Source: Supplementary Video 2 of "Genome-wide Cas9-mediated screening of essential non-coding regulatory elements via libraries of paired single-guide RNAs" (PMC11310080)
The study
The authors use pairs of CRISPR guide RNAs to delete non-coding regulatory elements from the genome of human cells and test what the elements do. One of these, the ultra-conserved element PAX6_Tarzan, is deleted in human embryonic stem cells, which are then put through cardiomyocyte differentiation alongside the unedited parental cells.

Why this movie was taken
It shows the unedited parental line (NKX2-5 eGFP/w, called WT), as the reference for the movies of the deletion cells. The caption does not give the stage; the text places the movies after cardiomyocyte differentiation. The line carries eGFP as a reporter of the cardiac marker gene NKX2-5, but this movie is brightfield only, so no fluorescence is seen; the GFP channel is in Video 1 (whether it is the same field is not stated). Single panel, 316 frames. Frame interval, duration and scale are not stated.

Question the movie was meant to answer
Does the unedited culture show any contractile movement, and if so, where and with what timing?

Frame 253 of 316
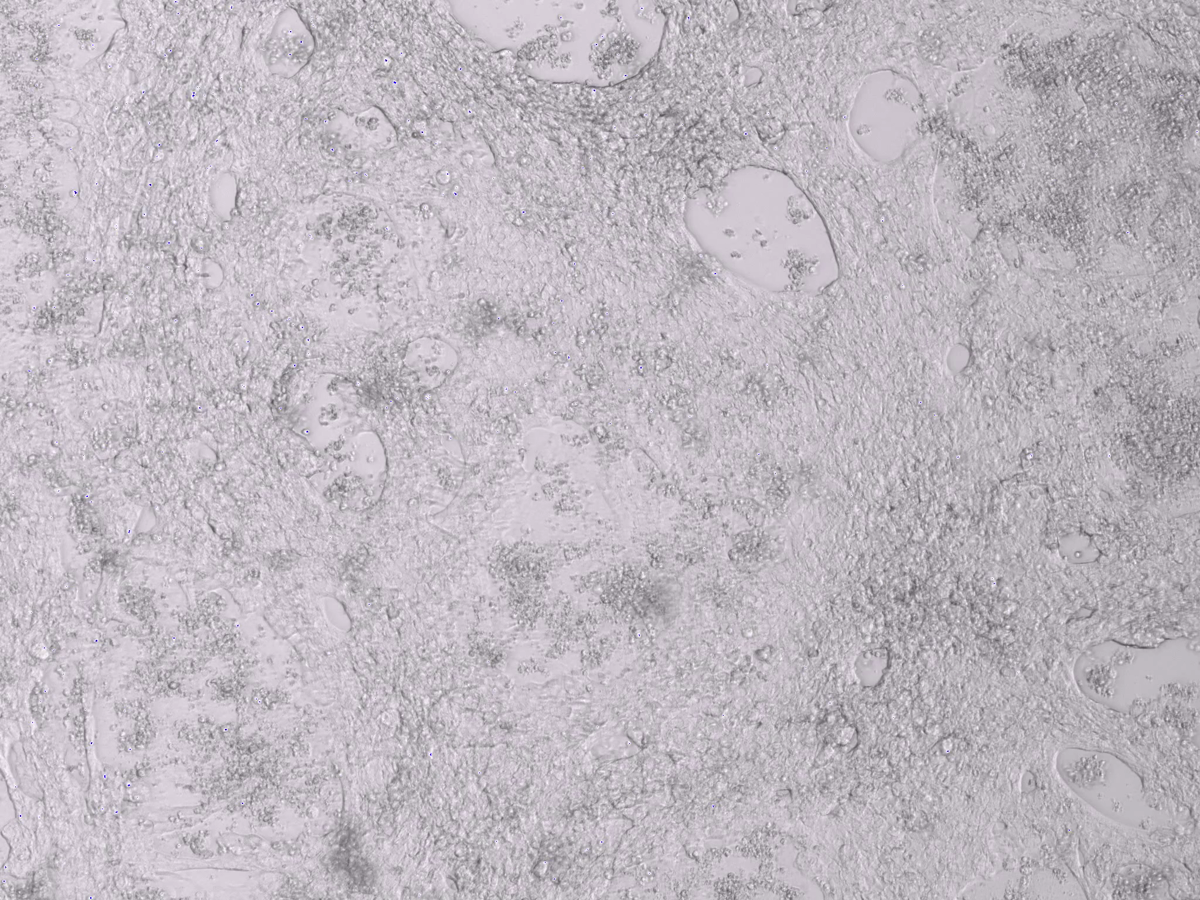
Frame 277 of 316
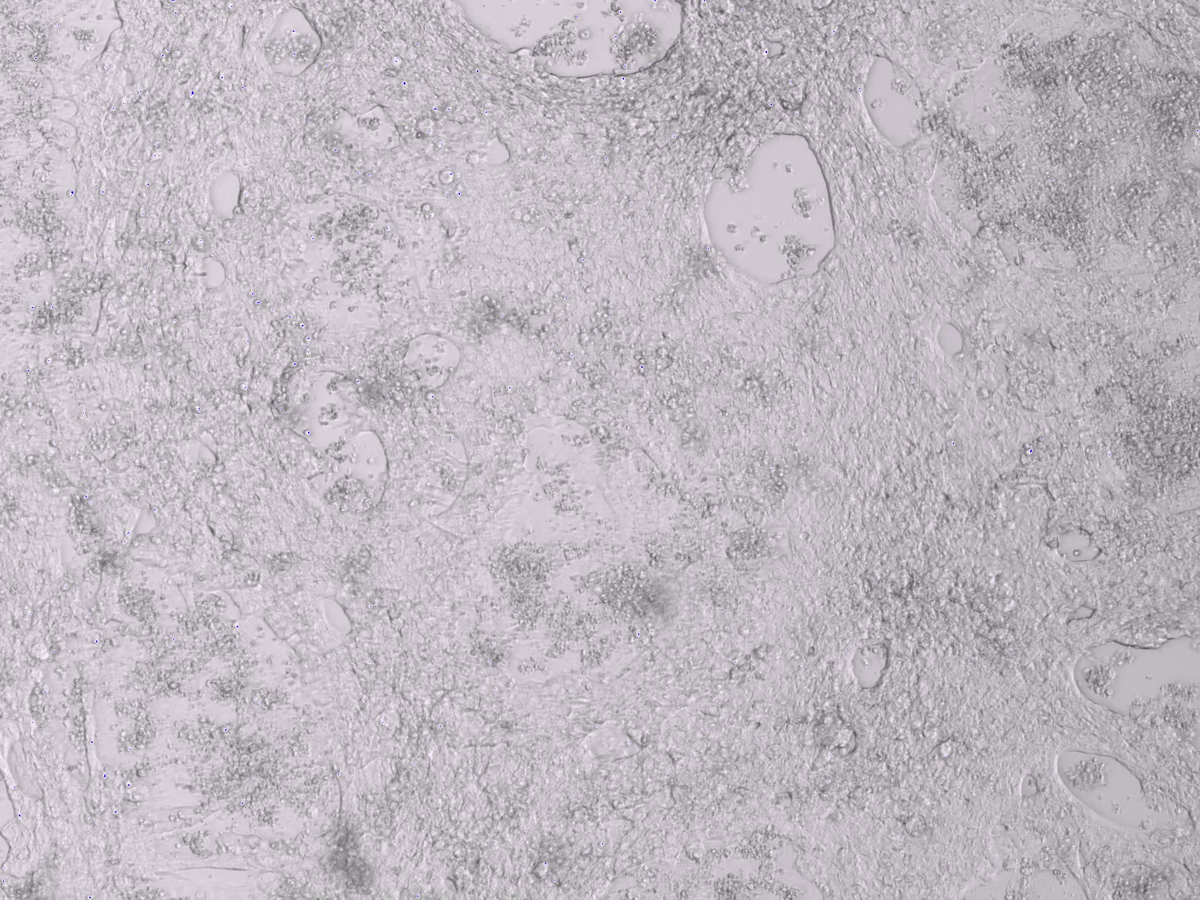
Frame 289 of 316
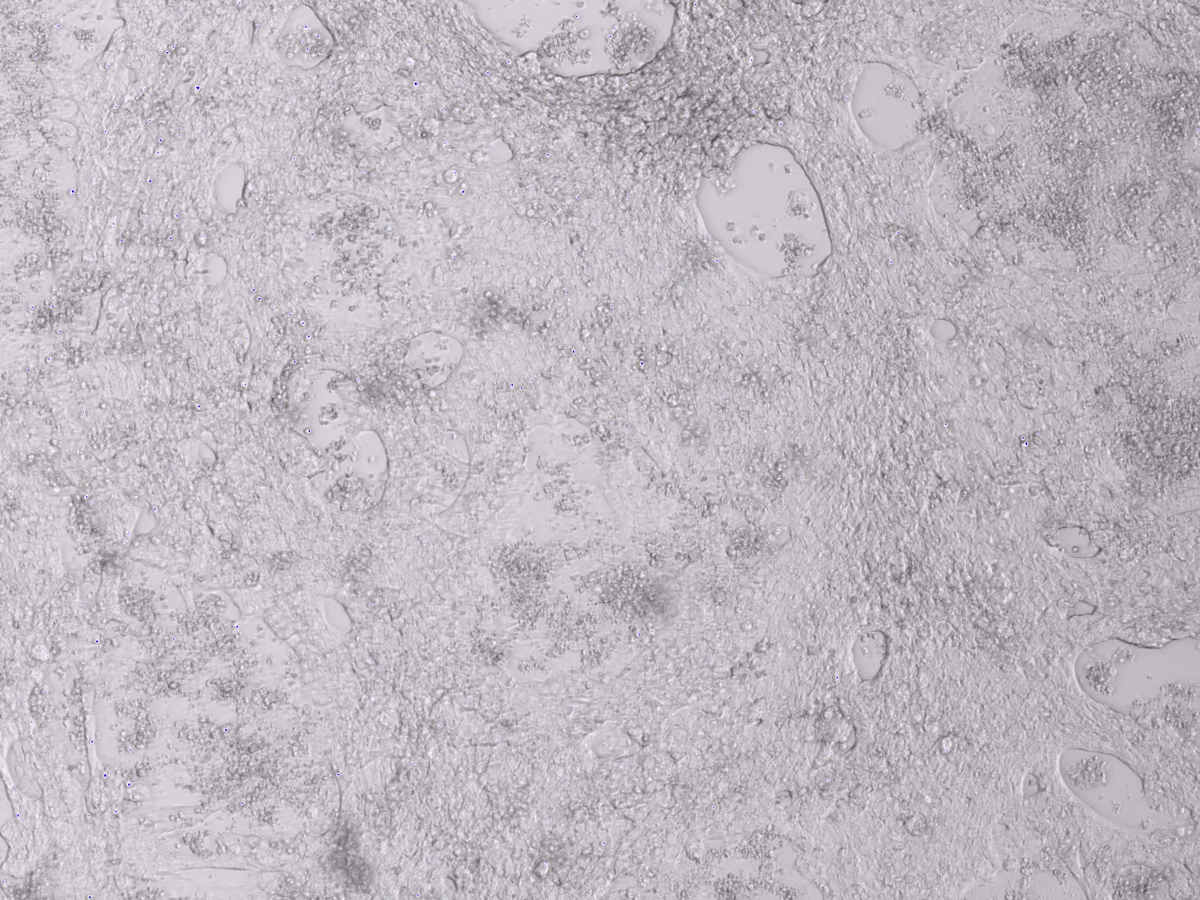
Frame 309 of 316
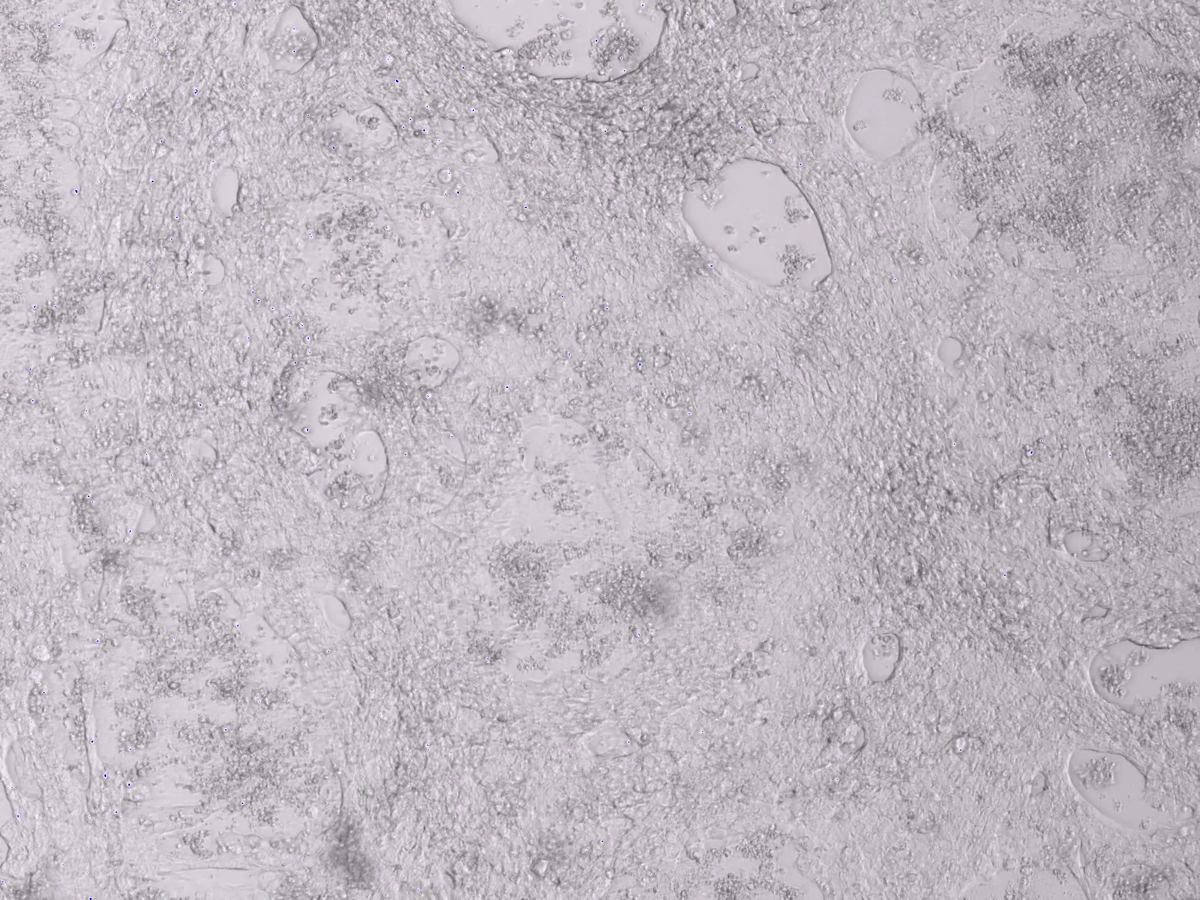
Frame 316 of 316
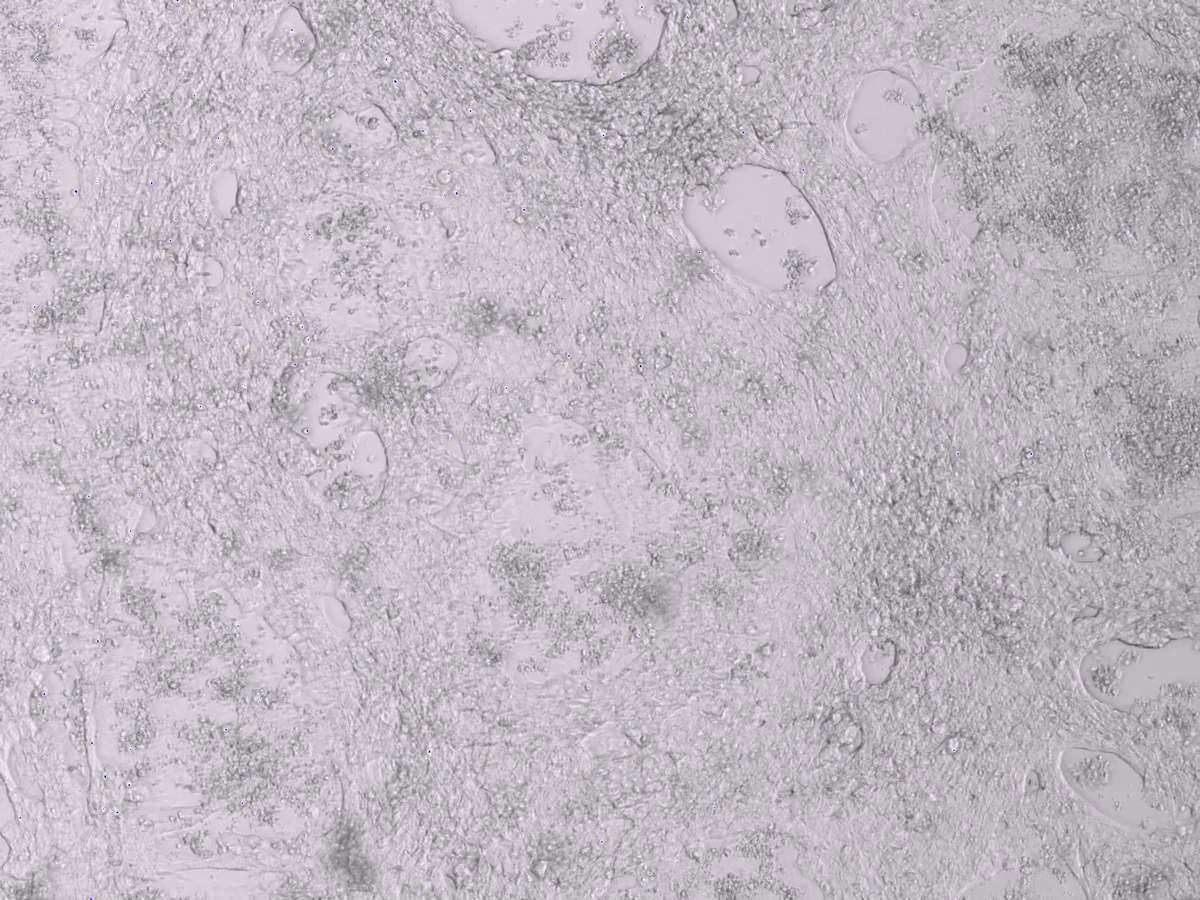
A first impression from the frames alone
Lower flank packs about 12 frames late in the fifth beat while tissue upstream stays on time. Frames and notes: the middle of the flank packs on schedule (about 83, 150, 220, 289). The lower flank packs near 86, 157 and 226, but only near 308 in the fifth beat, after being stretched sideways until about 304. At 307-309 the packed zone is more diffuse than at 235-236, and at 316 the lower part is still compact. The delay is therefore local and does not come from the pacemaker. Inference: either a stronger neighbouring muscle group overpowered mechanically normal shortening, or excitation crossed into this tissue late (a local conduction delay or near-block). Movement alone cannot separate the two, and only the second would be an electrical irregularity.

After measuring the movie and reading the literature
One blocked beat, completed from the side
In one of five beats of one sheet of unedited human heart muscle cells, the contraction wave running down one strip stopped partway, and the tissue just below contracted 12 to 16 frames late, in reversed order, as a second wave came from the right edge of the view; why it stopped is untested.

First, what is missing. No voltage or calcium record exists for this field, so electrical block cannot be proved, and the block did not recur in the one comparable movie (0 of 4 beats in Video 1). The claim rests on 1 of 5 beats in one sheet.

The observation itself holds. The top of the sheet contracts every 66-70 frames, and a band of shortening runs down the right flank. Tracked as material, so that it cannot leave the patch, the lower flank turns to shortening at 13, 82, 151, 221 and then 304, about 13 frames late. The edge is abrupt: the strip at y 520 is on time and the strip at y 560 is 15 frames late. A frame-to-frame measure and a matched-phase comparison agree. The new delay is confined to y about 550-690; tissue lower down was already late, and some on the lower right was earlier in beat 5.

The first reader left two explanations open. The order of contraction favours late activation. At y 640-690 a second front is present at the right edge at about +12 in beats 3, 4 and 5. In beat 5 the descending front stops and the second one continues leftward: +17, +20, +23, +24, +27, +28. The lower flank then shortens at full rate. At +5 it was still stretching, whereas in beats 2-4 it had begun to shorten.

Several measurements pull the other way. Stretching does slow on schedule in beat 5, and vertical strain is flat from about 293 to 304, which could be partial on-time force. The right edge begins slightly earlier and shortens faster in beat 5. The strip at the stopping line is already about 20% weaker. Mechanical override is therefore disfavoured, not excluded.

The first reader missed a related change: the right-hand tissue peaks at +5 in beat 1 but at +13 to +20 in the next four. The flank lag itself is nearly flat in beats 2-4, so a progressive Wenckebach cycle is not shown.

The paper does not report this. Fig. 6 and Supplementary Fig. 9 show stills, counts and three-spot intensity traces, and the text only contrasts irregular knockout beating with the unedited line. The nearest paper opened, PMC9541716, shows abrupt beat-to-beat changes of activation pattern in murine cultures. What remains new is one brightfield example in human cells. Its cause, and the route of the second wave outside the view, are untested. PMC7511828 warns that contraction order can depart from electrical order.

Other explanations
1. Stronger neighbour overpowers muscle active on time: about 12%. FOR: points a-c above, sideways stretch until about 304. AGAINST: no turn to shortening by +5; far-left tissue is also late; reversed graded order.
2. Excitation-contraction failure with on-time electrical arrival: about 10%. FOR: movement cannot see voltage. AGAINST: full-rate contraction later in reversed order.
3. Tracking, frame or patch artefact: about 3%. Two flow schemes and a phase-matched comparison agree; no frozen frame seen in the main movie (printout cut short near the end). All use one optical-flow algorithm.
Sub-questions within the best reading: the second wave could be an independent pacemaker rather than a detour (about 30%); the failure could be part of a Wenckebach-like cycle (at most 15%: the lower-flank onset lag is +1,+3,+4,+4,+17, nearly flat in beats 2-4, and no full cycle was recorded).

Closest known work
Nearest opened: PMC9541716 (passages): murine cardiomyocyte cultures on electrodes whose activation pattern changes abruptly between spontaneous beats, less complex under blebbistatin. Same: beat-to-beat change of activation direction. Differs: electrical recording, murine, changes read as shifts of origin; no mapped local failure with reversed completion in the passages read.
PMC4452796 (opened): neonatal rat monolayers with reentry and unstable activation sites.
PMC7511828 (opened): hiPSC-CM sheets, motion vectors plus field potentials; contraction order can differ from electrical order; the main caveat.
PMC13586264 (opened): contraction wavefronts used as surrogate for activation in hiPSC-CM sheets.
PMC5339708 (opened): hESC-CM activation maps across days; the search words found no block passage.
Not opened (titles and abstracts only): PMC6062105, PMC5874259, PMC3817246, PMC13441843.
Left as new: one brightfield example, in unedited hESC cardiomyocytes, of a local failure in one beat with reversed activation beyond it. The principle is known.

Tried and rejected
Patch-leaving: rejected by material tracking. Reference-frame bias: rejected by frame-to-frame divergence and matched-phase comparison. Late pacemaker: rejected, top spacing stays 70. Permanent gap: disfavoured; Video 1 conducts in 4 of 4 beats and GFP-positive tissue looks continuous there. Mechanical override: disfavoured, not excluded. Knockout movies: not comparable. Video 1 has frame jumps and noisy flow; its map gives +17 for lower left in beat 1, which I attribute to the jump near frame 50 and do not count. A check printed nothing and left no Video 1 flow; it was redone in a check. My first draft overstated how cleanly failure precedes the sideways pull.

